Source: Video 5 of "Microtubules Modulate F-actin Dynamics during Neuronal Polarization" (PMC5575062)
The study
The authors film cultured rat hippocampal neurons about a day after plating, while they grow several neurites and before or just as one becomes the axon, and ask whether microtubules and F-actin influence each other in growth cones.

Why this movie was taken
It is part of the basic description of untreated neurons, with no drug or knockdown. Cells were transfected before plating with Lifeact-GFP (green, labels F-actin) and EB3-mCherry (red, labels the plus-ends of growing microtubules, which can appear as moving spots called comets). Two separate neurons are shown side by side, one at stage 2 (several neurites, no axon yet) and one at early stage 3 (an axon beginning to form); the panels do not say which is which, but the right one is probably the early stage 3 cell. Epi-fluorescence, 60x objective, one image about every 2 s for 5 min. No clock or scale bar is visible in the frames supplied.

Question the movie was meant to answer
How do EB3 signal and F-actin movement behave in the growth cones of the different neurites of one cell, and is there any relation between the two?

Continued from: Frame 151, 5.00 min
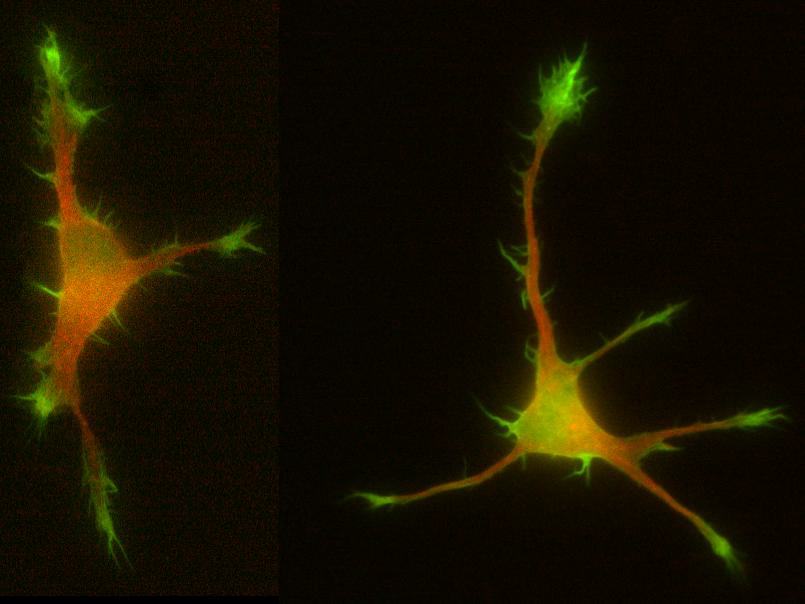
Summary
These neurons extend neurites by coupling microtubule-filled shafts to actin-rich growth cones. Over 5 min, EB3 comets run tip-ward in all eight neurites of both cells, while F-actin in every cone flows rearward at about half the comets' speed. The two systems therefore work against each other near the cone base. EB3 is strongest in somata and shafts and falls off where Lifeact is strongest.

In the presumed stage 2 cell, F-actin shifts between sites. The soma tuft shortens (0–0.43 min), rebuilds and splits (about 1.4 min), shrinks to a stub (by 3.6 min), restarts briefly (3.8 min) and shortens again. The lower cone loses more than half its Lifeact signal as its core retreats by about a sixth of its distance from the soma, the upper cone loses about a third, and the side cone gains slightly and advances.

The presumed axon's cone alternates between splayed (0.7 min), compact (2.33 min), cup-shaped (3.1 min) and asymmetric forms (4.03 min onward), but its base stays put. A minor neurite of the same cell advances its cone by about a fifth. Filopodia often hook before shortening (1.9, 4.03, 4.67–4.93 min), although some straighten.

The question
The movie answers this partly. EB3 comets are faint against soluble EB3 but clear along each shaft. Nearly all those detected move toward the tip, as is known for most EB comets in such neurites [PMC12718633]; sparse opposite ones could be missed. In the authors' nocodazole movie, the same kind of streaks disappear from a neurite, so they do report growing microtubules.

In the presumed early stage 3 cell, the presumed axon has the brightest EB3 shaft, slightly more comets per length than its siblings, and the cone whose F-actin changes fastest, about 1.4–1.8 times the minor cones. This fits a link between microtubule growth and actin dynamics, but shaft and cone thickness also raise the signal. The stage 2 cell shows no such ranking: comets are easiest to find in the side neurite, whose cone is the least changeable of the three.

Moment by moment, comet traffic and cone actin do not rise and fall together consistently. One minor neurite extends its tip after a bright EB3 packet arrives (2.2–4.47 min), yet the axon's cone reshapes at 2.33 and 4.83 min with few or no comets near it. In migrating sensory growth cones, too, plus-end behaviour did not differ specifically between extension and retraction [PMC6056669]. Two cells and no perturbation cannot show cause.

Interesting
1. Filopodia bend, then withdraw or recover (1.9–2.7, 4.67–5.00 min). Lost tip adhesion under rearward pull could buckle them, bundles could twist [PMC8960877], or flexible cofilin-rich stretches could bend [PMC9068697]. The bending is clear; its cause is uncertain. Test with myosin II inhibition, adhesion markers, cofilin imaging and three-dimensional imaging.

2. F-actin falls in the stage 2 cell's lower and upper cones and soma tuft while it rises slightly in the side cone and recovers in a lateral protrusion. Neurites might compete for actin or regulators, or this could be coincidence or, for the blurred upper cone, focus. Confidence in the loss from the lower cone is high; confidence in competition is low. Test by locally stimulating one cone while measuring its siblings, in many cells.

3. A bright EB3 packet crosses half a minor neurite (2.2–3.8 min) before that tip extends. It could be several microtubules growing together and promoting protrusion, or chance. Confidence in the packet is high and in the link low. Test by scoring many packet arrivals against tip extension, and by triggering local microtubule loss before arrival.

